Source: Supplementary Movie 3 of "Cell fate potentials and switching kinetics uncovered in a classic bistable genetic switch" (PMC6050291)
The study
The authors build a reporter system to follow production of two mutually repressing phage lambda transcription factors, CI and Cro, in the same live Escherichia coli cells. Each protein is made fused to the yellow fluorescent protein Venus with a different localization tag (Tsr, a membrane protein, or LacI, a DNA-binding protein), and an enzyme (UBP1) cuts the tagged Venus off as the fusion is made.

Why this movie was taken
It is a control for the reporter system. The colony is strain XF003, which expresses only LacI-Venus-Ub-CI, with no Tsr-tagged reporter. LacI binds lacO sites carried on a plasmid. Yellow is Venus fluorescence, overlaid on a gray transmitted-light image of the cells. Single panel. Imaging was as for the main time-lapse movies: cells on an agarose gel pad at 36.5 °C, one frame every 5 min, with Venus photobleached after each detection so that spots report newly made molecules. Printed clock runs from 0 to 170 min. Scale bar 3 µm.

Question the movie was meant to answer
Where in the cells do the LacI-Venus spots appear, and how do they vary over time as the colony grows?

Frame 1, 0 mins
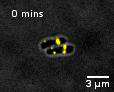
Two *E. coli* rods, each roughly 3.5 µm long, lie side by side and carry half of the lambda switch reporter. In the full switch, CI and Cro repress each other's transcription, so a cell tends to settle in a CI-high or a Cro-high state. Here only CI is reported. As each LacI-Venus-Ub-CI chain is made, UBP1 cuts after ubiquitin, leaving CI free of its tag while LacI-Venus binds lacO sites on the plasmid. Each tag therefore counts one CI made, but its position marks the plasmid, not where CI acts. Because Venus is bleached after each detection, later spots should reflect the preceding 5 minutes or so of production. The control asks whether LacI-Venus stays inside the cell body, where it could be told from Tsr-Venus: Tsr also makes compact spots, but mostly within half a micrometre of a cell pole (PMC5957405).

At the start, both cells contain LacI-Venus, gathered into a strong focus about two-thirds of the way along each rod, more than 1 µm from the nearer pole, while most of the cell interior is dark. That fits tags concentrated on plasmid DNA, probably in a plasmid cluster. The lower cell's focus stretches across its width, perhaps two neighbouring clusters. Paler specks near the cell edges are ambiguous and may be transmitted-light texture. The upper rod already narrows near midcell, so it is probably dividing. This first signal could include Venus accumulated before bleaching began.

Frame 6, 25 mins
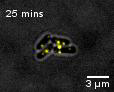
Both founders elongate and divide, and each of the four daughters inherits plasmid DNA that LacI-Venus can mark. The upper founder is narrowed near midcell from the start and the lower one is by 10 min, presumably through FtsZ-driven septation. Both constrictions deepen until the sister cells hinge apart at their new poles by 20–25 min. The rods were therefore already late in their cycle at the start.

While still joined, each founder carries foci on both sides of its division site, so plasmid clusters are already distributed to both halves. The paler specks in the left halves at 0 min were probably weak foci, since LacI-Venus recurs there.

LacI-Venus stays punctate, although some foci lie near cell edges. Foci persist despite repeated bleaching, so CI is still being made. Their brightness varies: the upper right daughter has a strong focus at 20 min that is much dimmer at 25. Small, irregular bursts of synthesis could explain this, as could plasmid movement or focus. The larger initial signal fits pre-bleach accumulation.

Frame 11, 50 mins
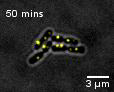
The four daughters are completing another growth cycle while still making CI. The lower right cell lengthens from about 3 to 4.4 µm, and by 50 min midcell constrictions mark it, its upper neighbour and the lower left cell. The upper left cell shows no clear constriction. The previous round began constricting near 10 min, so the cycle is roughly 35–40 min.

LacI-Venus returns after each bleach as one to a few compact foci per cell, and no cell goes dark, suggesting sustained CI production. In the lower right cell, two foci persist in the half nearer the colony centre, while the other half appears empty at 35 min and regains two weaker foci by 50. Both halves still share a cytoplasm, so this asymmetry more likely reflects plasmid clustering, local capture of LacI-Venus or focus than separate CI synthesis. The three constricting cells carry foci on both sides of the septum. Edge-lying foci stay discrete, consistent with off-centre plasmids, perhaps excluded by the nucleoid.

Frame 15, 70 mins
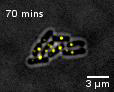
All four cells have now divided, giving eight, and growth is turning the branched chain into a compact patch. The three cells constricted at 50 min separate first; the upper left cell follows, with its septal cleft obvious by 70. The outer lower right daughter lengthens from about 2.7 to 3.1 µm, so it keeps growing after separation, by too little over 15 min to fix a doubling time. As septa release, daughters pivot: the bottom left cell swings beneath its neighbours, and the two rightmost cells come to lie side by side, probably through growth pressure and cell-cell adhesion.

LacI-Venus still returns as one or a few discrete foci per cell. The bottom left cell brightens from a weak focus at 55 min to a strong one by 60–70, whereas the top left daughter, marked through 65, is almost dark at 70 while its sister stays bright. Once cytoplasms separate, sisters can genuinely differ in CI synthesis, so random bursts are plausible, though plasmid supply and focus remain alternatives. The inner upper right cell's focus stays near midcell, while others shift along their cells, consistent with mobile plasmid clusters.

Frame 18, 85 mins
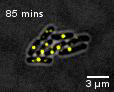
The eight cells spend this interval elongating, with no clear division, as expected midway through a cycle of about 35–40 min. The lower right cell grows from roughly 3 to 4 µm and its upper neighbour from about 2.4 to 3.3 µm, so neither shows growth slowing from crowding. A possible waist in that upper neighbour may be an early septum.

CI production continues but varies between cells. The upper right cell keeps a clear LacI-Venus focus through 80 min, then is almost dark at 85 while the cell beside it brightens. The nearly dark top left cell regains weak foci by 75 and has two near its outer pole at 85. Its near-dark frame was therefore temporary, as small bursts of synthesis, plasmid movement or focus could produce. In contrast, the top middle cell's focus returns near midcell in every frame, suggesting that fresh LacI-Venus repeatedly loads onto a fairly immobile plasmid cluster. One focus in the inner central cell stretches, becomes two, then appears compact again, perhaps as plasmid clusters part and rejoin.

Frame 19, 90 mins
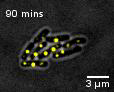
The cells keep making CI midway through their growth cycle, but output still changes within one 5-minute bleach interval. The nearly dark upper right cell regains two weak LacI-Venus foci, one in each half, so its CI synthesis had not shut off. Conversely, the top left cell loses its two outer foci and is almost dark again. These reversals fit infrequent bursts of CI production, with plasmid movement or focus as alternatives.

Fresh LacI-Venus also reveals changing plasmid positions. The lower right cell's single focus gives way to two, both in the half nearer the colony centre, perhaps because one plasmid cluster separated. In the bottom left cell, the flanking foci lie farther from the bright central one, with the left focus now near the pole. Both halves are thus marked before any clear septum appears. The top middle cell's focus has shifted slightly off midcell, so its cluster is less fixed than I suggested. No cell clearly divides.

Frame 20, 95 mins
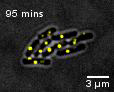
The top left cell resumes visible CI production. It was almost dark at 90 min and now carries two weak LacI-Venus foci, one in each half, so its second dim spell was as brief as its first. Infrequent bursts fit best, though plasmid movement out of focus could look the same.

Plasmid positions keep changing too. The lower right cell goes from two foci to one, roughly where the inner focus lay, so its apparent cluster separation either reversed or left one cluster unmarked. The upper right cell's inner focus brightens and stretches across the cell, as two close clusters might. In contrast, the long central cell and its inner neighbour each keep a strong focus in both halves, placing plasmid on either side of a future midcell septum.

The bottom left cell's outer focus moves to the cell edge but stays compact. Edge position alone therefore does not identify a Tsr-like signal. Cells keep elongating, and the top left cell pivots, probably pushed by growing neighbours; no division is clear.

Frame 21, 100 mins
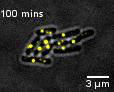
The top left cell, almost dark at 90 min, is now making CI strongly. One of its two weak LacI-Venus foci is replaced by a bright one in the outer half, and two weaker foci lie close together near midcell. Brightening over two successive bleach intervals suggests a burst of synthesis, although better focus could contribute. The inner cell beside the long central cell also brightens in both halves, as expected if new LacI-Venus from a shared cytoplasm loads onto plasmid clusters on each side of midcell.

Plasmid marking shifts elsewhere: the bottom left cell loses its edge focus, and the upper right cell's stretched inner focus becomes compact again. The lower right cell's focus moves to its edge but stays discrete.

The central and upper right cells now bend near midcell, with a possible early septum in the central one. That timing fits the 35–40 min cycle, but no separation is clear.

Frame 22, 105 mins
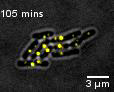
The top left cell's CI burst appears to have ended. Its bright outer LacI-Venus focus is gone, leaving two weak foci in the half nearer its neighbours. Because bleaching removes earlier signal, this drop probably means less new CI in these five minutes, rather than loss of CI already made, though plasmid movement or focus could contribute. The upper right cell's inner focus also fades to weak specks, while its outer half keeps a weak focus.

Other cells move the opposite way, so output is not coordinated across the colony. The top middle cell's focus brightens, with weaker foci now on either side, suggesting that LacI-Venus has marked more plasmid clusters. In the central cell, the weak pair beyond midcell becomes one brighter focus, perhaps from clusters converging plus fresh synthesis. The bottom left cell's two main foci now lie closer together.

The central and upper right cells remain bent near midcell, but neither has clearly separated.

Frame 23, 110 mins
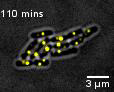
The bottom left cell has begun to divide, with plasmid clusters already in both future daughters. A notch now marks midcell in this rod of about 4.5 µm, probably where an FtsZ ring is drawing the envelope inward. LacI-Venus forms two foci on each side. At 105 min the two main foci sat less than 1 µm apart near midcell; now that zone is clear. The clusters have probably split and moved outward, perhaps as the nucleoids separate, although bleaching means new tags may simply have marked different plasmids.

CI production rises again in several cells. The top left cell regains a bright focus near midcell, so its drop at 105 min was another brief lull. Both halves of the upper right cell brighten, as does the lower right cell's single focus, whose far half stays unmarked. Improved focus could contribute, but the left central cell's foci do not brighten together, arguing against a purely field-wide effect. LacI-Venus remains punctate throughout.

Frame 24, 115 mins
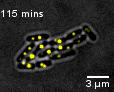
The colony is entering its next round of division, and the growing cells push separated sisters out of line. The upper right cell's outer half has come off as a rod of about 2.5 µm and swung sharply across the end of its neighbours. Such a fast pivot is probably the release of strain from growth, once the septum no longer held it. The bottom left cell's cleft is clearer and its right half now tilts, so septation is nearly or fully complete. Near the centre, a short rod also turns, perhaps a newly separated daughter. The last separations fell between 50 and 70 min, so this cycle looks longer than the 35–40 min I estimated, unless earlier separations were hidden.

CI output remains unsynchronised. LacI-Venus fades in the released outer rod and the lower right cell, while the top left cell's second focus strengthens and the leftmost central cell goes from one focus to two. The bottom right daughter's two foci now nearly touch, as mobile plasmid clusters could.

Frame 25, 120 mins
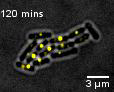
The bottom left cell has completed division. Its daughters now meet at a sharp angle, with their new poles slipping past each other, so the septum no longer holds them in line. The left daughter keeps two LacI-Venus foci. In the right daughter, the nearly touching pair gives way to one focus at the edge facing its neighbours, perhaps because the plasmid clusters merged or only one was newly marked.

CI production appears lower in several outer cells. The rod released at 115 min shows no clear focus, and its inner sister has only faint specks. The leftmost cell goes from two foci to one pale spot at its edge, and the top left cell from two to one weak focus. A focus shift could dim several cells together, but the top middle cell and several interior cells still have bright, compact foci, so separate lulls in synthesis remain plausible. The lower right cell is different: its LacI-Venus has fallen in most frames since 90 min, to roughly an eighth, and the rod has stayed near 4 µm since 85 without dividing. Its growth and CI synthesis may be failing together, although uneven plasmid capture or focus could also dim it.

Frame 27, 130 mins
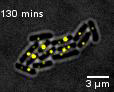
Growth is forcing the colony to bend where cells have separated. The two parallel rods at the upper right stay nearly in line with their inner neighbours through 125 min, then both swing about 20–25° by 130, opening sharp angles at their inner poles. The upper of the two is now clearly parted from the inner half of the top middle cell, so that cell has divided as well, giving about 13 cells. The rods turn together, probably because septa no longer hold them straight and growing neighbours push on both.

Growth itself is uneven. The bottom left daughters keep lengthening, but the top left cell has stayed at 3.0–3.2 µm since 115 min and the lower right cell near 4 µm since 85, neither dividing.

CI production recovers in cells that looked quiet at 120 min. The leftmost cell and the lower of the two swinging rods regain clear LacI-Venus foci at 125 and keep them. The outermost rod shows faint specks, then one weak focus. These were brief lulls, not shutoff, though better focus could contribute. Meanwhile the top left cell goes from one focus to two and back to one weak edge focus, and the right bottom daughter dims, so output remains uncoordinated.

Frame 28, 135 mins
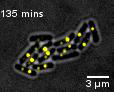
CI production strengthens at the colony's upper right end while falling in the top left cell, so output stays uncoordinated. The outermost rod's LacI-Venus focus, weak at 130 min, returns brighter in the same outer half, continuing its recovery from the quiet spell at 120. Both swinging rods brighten too, as does the right bottom daughter, whose two foci had dimmed. Sharper focus could contribute, but the top left cell goes almost dark and the inner right cell's main focus fades, so it cannot explain everything.

In the outermost rod, and in the lower right cell with its weak focus, one half stays unmarked although both cells make CI, as expected if plasmids are clustered unevenly. In the central cell, the main focus brightens and lies about 0.5 µm nearer midcell, suggesting plasmid movement or marking of another cluster. It now almost touches the upper neighbour's focus, but each remains compact.

Growth tilts the top middle cell further; no division is clear.

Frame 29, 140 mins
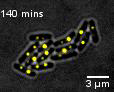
The inner right cell's CI output recovers. The focus in its half nearer the colony centre, faded at 135 min, returns as one of the brightest in the colony, while the focus in its other half dims. If both halves still share a cytoplasm, this opposite change can't come from synthesis alone; new LacI-Venus was probably captured unevenly by plasmid clusters, or one cluster shifted in focus. The leftmost cell likewise goes from one dominant focus to two more equal ones.

The top left cell, almost dark at 135, regains two weak foci, so this lull was again brief. Both foci in the right bottom daughter strengthen, as more CI synthesis would predict, while the outermost rod fades and the lower right cell's lone focus stays weak. Output remains uncoordinated.

The nearly touching foci of the central cell and its upper neighbour now lie apart, confirming separate plasmid clusters in separate cells. The upper swinging rod is pushed outward as a whole: its focus keeps about the same distance from the outer pole, near 1.75 µm, so the plasmid cluster holds its place inside the cell. No division is clear.

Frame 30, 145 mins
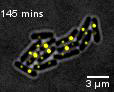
The right bottom daughter now makes little CI: both LacI-Venus foci dim, reversing the strengthening at 140 min. They also lie farther apart, about 1.6 µm instead of 1.1, although the rod hardly lengthens, so growth alone can't explain it; its plasmid clusters probably moved, or new tags marked different ones. The rod tilts toward the colony, perhaps turned by its growing neighbours.

The outermost rod does the opposite. Its focus returns strongly in the same outer half, while its other half shows at most a faint speck, so plasmid there still captures little LacI-Venus. The lower swinging rod apparently goes from one bright focus to two weaker ones, as if a cluster split or fewer new tags were shared between clusters. The top left cell sinks to one faint edge focus, another lull.

Several interior foci stay bright, so these drops are not colony-wide. Foci remain compact even where neighbouring cells' foci nearly touch, and no division is clear.

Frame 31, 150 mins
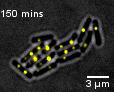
CI output falls further in the right bottom daughter. Its LacI-Venus focus nearest the left daughter disappears and only a faint speck remains in the other half, its second successive drop. The rod still appears to lengthen, so low CI synthesis isn't accompanied by arrested growth. The outermost and lower swinging rods dim too. The latter keeps one weak focus, which makes the cluster split I suggested at 145 less likely than reduced labelling. Focus may contribute, but the upper swinging rod and several interior cells stay bright, while the top left cell's lone edge focus strengthens slightly.

Growth continues to buckle the colony's lower edge: the two bottom daughters rotate roughly 10° in opposite directions, sharpening the angle where their poles meet, probably because growing neighbours push on unlinked sisters. The nearly touching central foci separate from about 0.8 to 1.4 µm as their host cells shift, each plasmid cluster staying with its own cell. No division is clear.

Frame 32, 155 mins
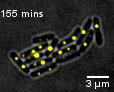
Growth now rearranges the colony by sliding as well as buckling. Two neighbouring inner right rods slip past each other in opposite directions by roughly half a micrometre, while the left-central rods rotate about 10–15° towards the lower colony edge and pack more nearly parallel. Unequal pushing from elongating neighbours could do this, moving each cell's LacI-Venus with it. The focus pair I followed at 150 min separates further, to about 2 µm, mainly because its host cells shift.

CI output returns in the right bottom daughter: two weak foci reappear about 1.6 µm apart, as at 145, so its dark spell was brief and its plasmid clusters probably persisted. The outermost and lower swinging rods brighten too, while the top left and lower right cells fade, so output remains uncoordinated.

A possible waist in the outermost rod may be an early septum. Its LacI-Venus still marks only one half, so plasmid could be shared unevenly if it divides there.

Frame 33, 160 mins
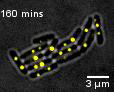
The outermost rod now shows that it holds plasmid on both sides of its probable division site. Its long-unmarked half gains a LacI-Venus focus just beyond the waist, while the other half keeps its main focus and adds a faint one at the edge. A plasmid cluster may have crossed midcell, or existing plasmid there may have captured fresh tags at last. Either way, this weakens my suggestion at 155 min that division would share plasmid unevenly. No separation is visible yet.

CI output stays uncoordinated. The right bottom daughter brightens further, ending its lull, while the top left cell falls to one faint edge speck and its lower neighbour loses one of three foci as the others weaken. In the left-central rod above the right bottom daughter, the weak focus brightens to nearly match its partner, so more of its plasmid is capturing new LacI-Venus. The upper swinging rod's focus moves outward about 0.4 µm. Every clear focus remains compact.

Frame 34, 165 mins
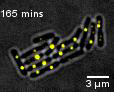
The plasmid clusters move apart in several interior cells, probably as those cells prepare to divide. In the left-central rod above the right bottom daughter, the two LacI-Venus foci separate from about 0.9 to 1.4 µm and now sit either side of midcell. Foci pairs in the right bottom daughter and two inner right cells also widen, by roughly 0.3–0.6 µm. Five minutes of elongation alone can't easily explain that, although fresh tags may simply have marked different plasmids.

Growth buckles the upper right end sharply. The lower swinging rod rotates about 15–20°, opening a clear bend with the lower right cell, and packs between its neighbours, leaving three rods nearly parallel.

The two cells that stopped lengthening are now both nearly silent. The lower right cell, still undivided at about 4 µm, loses its last visible focus after a decline that began near 90 min, and the top left cell, still about 3.1 µm, keeps at most a faint speck. Growth and CI synthesis may have failed together in both, though the movie cannot show a cause. Other cells remain active: the lower swinging rod gains weak foci in its outer half. The outermost rod's newly marked half fades to faint specks, so its plasmid share is uncertain again; it hasn't separated.

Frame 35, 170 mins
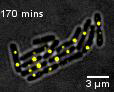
Growth again rearranges the colony by sliding. The inner right rods slip past each other by another half micrometre or more, while the lower central rods shift together toward the bottom edge and carry their plasmid clusters along. The left bottom daughter, now at the colony's left end, rotates more than 10° further and stands almost upright as its neighbours push past it. At the upper right, the two swinging rods lean back toward the colony by roughly 10°, partly undoing the bend of 165 min, and a wedge opens beside the outermost rod.

In the right bottom daughter, the foci widen from about 2 to 2.3 µm, more than its slight elongation predicts, so its clusters probably keep moving apart. The left-central rod's pair stays near 1.4 µm. The outermost rod, 4.3 µm long, is waisted at midcell but not separated, and still marks mainly one half. No new separation has been clear since about 130 min.

The top left cell has no visible LacI-Venus and the lower right cell almost none, whereas the lower inner right rod brightens. Clear foci remain compact and mostly well inside the cell tips to the end. Tsr-Venus also forms compact spots but at the poles (PMC5957405), so it is this non-polar position, more than compactness, that supports LacI-Venus as a plasmid-localised reporter.

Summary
Each cell makes a LacI-Venus-Ub-CI chain. UBP1 cuts it, freeing CI, while LacI-Venus binds lacO sites on plasmids. Bleaching removes old signal, so each frame mainly reports CI made in the preceding 5 minutes.

Two founders divided by 20–25 min and their four daughters by 70 min, a cycle of about 40–45 min. About five of these eight cells then divided, with separations clear at 115–130 min, giving about 13 cells. No further separation is clear by 170 min. Separated sisters buckled and slid as neighbours grew, and the left bottom daughter swung almost upright.

Most cells kept making CI, in uneven amounts. The top left cell was almost dark at 90, bright at 100, weak at 105 and bright again by 115, which fits bursts of synthesis. Sisters and neighbours changed independently. LacI-Venus formed one to three foci in most cells, often on both sides of midcell before division, so plasmid clusters usually reached both daughters.

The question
The movie answers where the spots appear clearly, but why they vary only partly. LacI-Venus forms compact foci in the cell body, near midcell or within either half (90, 115, 145, 170 min). In six rods traced along their length, only 2 of 82 clear foci lay within 0.5 µm of a cell end, the typical distance being 1.2 µm. Tsr-Venus is also compact but mostly polar: 83% of new spots were near poles in another strain (PMC5957405), and they sit at poles in this study's Tsr-only colony. Distance from the pole therefore separates the reporters. Some LacI foci lie at a side wall (95, 120 min), and a few come near a tip, so single spots can be ambiguous. Foci brighten, fade, move, split or vanish without coordination between cells. Most dark spells last one or two frames, but the lower right cell declines from 90 min to almost nothing, and the top left cell fades after 125. Irregular CI production fits the short changes, but plasmid movement, uneven capture and focus also contribute. The movie has no plasmid marker, and its display may hide faint diffuse signal.

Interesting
1. Two cells stop growing and lose LacI-Venus. The lower right cell stays near 4 µm from 85 min while its signal falls about eightfold by 120; the top left cell stays at 3.0–3.2 µm from 115 and is dark by 170. The right bottom daughter, by contrast, lengthens through its dark spell. Growth and protein synthesis may fail together; the lengths are fairly sure, the link is not. Test: follow them longer with a constitutive reporter and a viability dye.

2. Growth and division slow even in active cells. The outermost rod grows from 2.5 to 4.3 µm in 55 min, a doubling of about 70 min, and is waisted but undivided at 170; the bottom left daughters double in about 50–60 min. Light damage, nutrients, crowding or reporter load could be responsible; moderately sure. Test: vary the light dose and use a strain without the reporter.

3. The plasmid avoids the poles, yet may be shared unevenly. High-copy ColE1-type plasmids collect mostly at nucleoid-free poles (PMC3902917), so these foci suggest a plasmid positioned differently, perhaps a low-copy one with its own partition system; that is a guess. The outermost rod still marks mainly one half from 115 to 170 min, and at 140 min the inner right cell's halves change oppositely. Test: label the plasmid independently and count copies in both daughters.

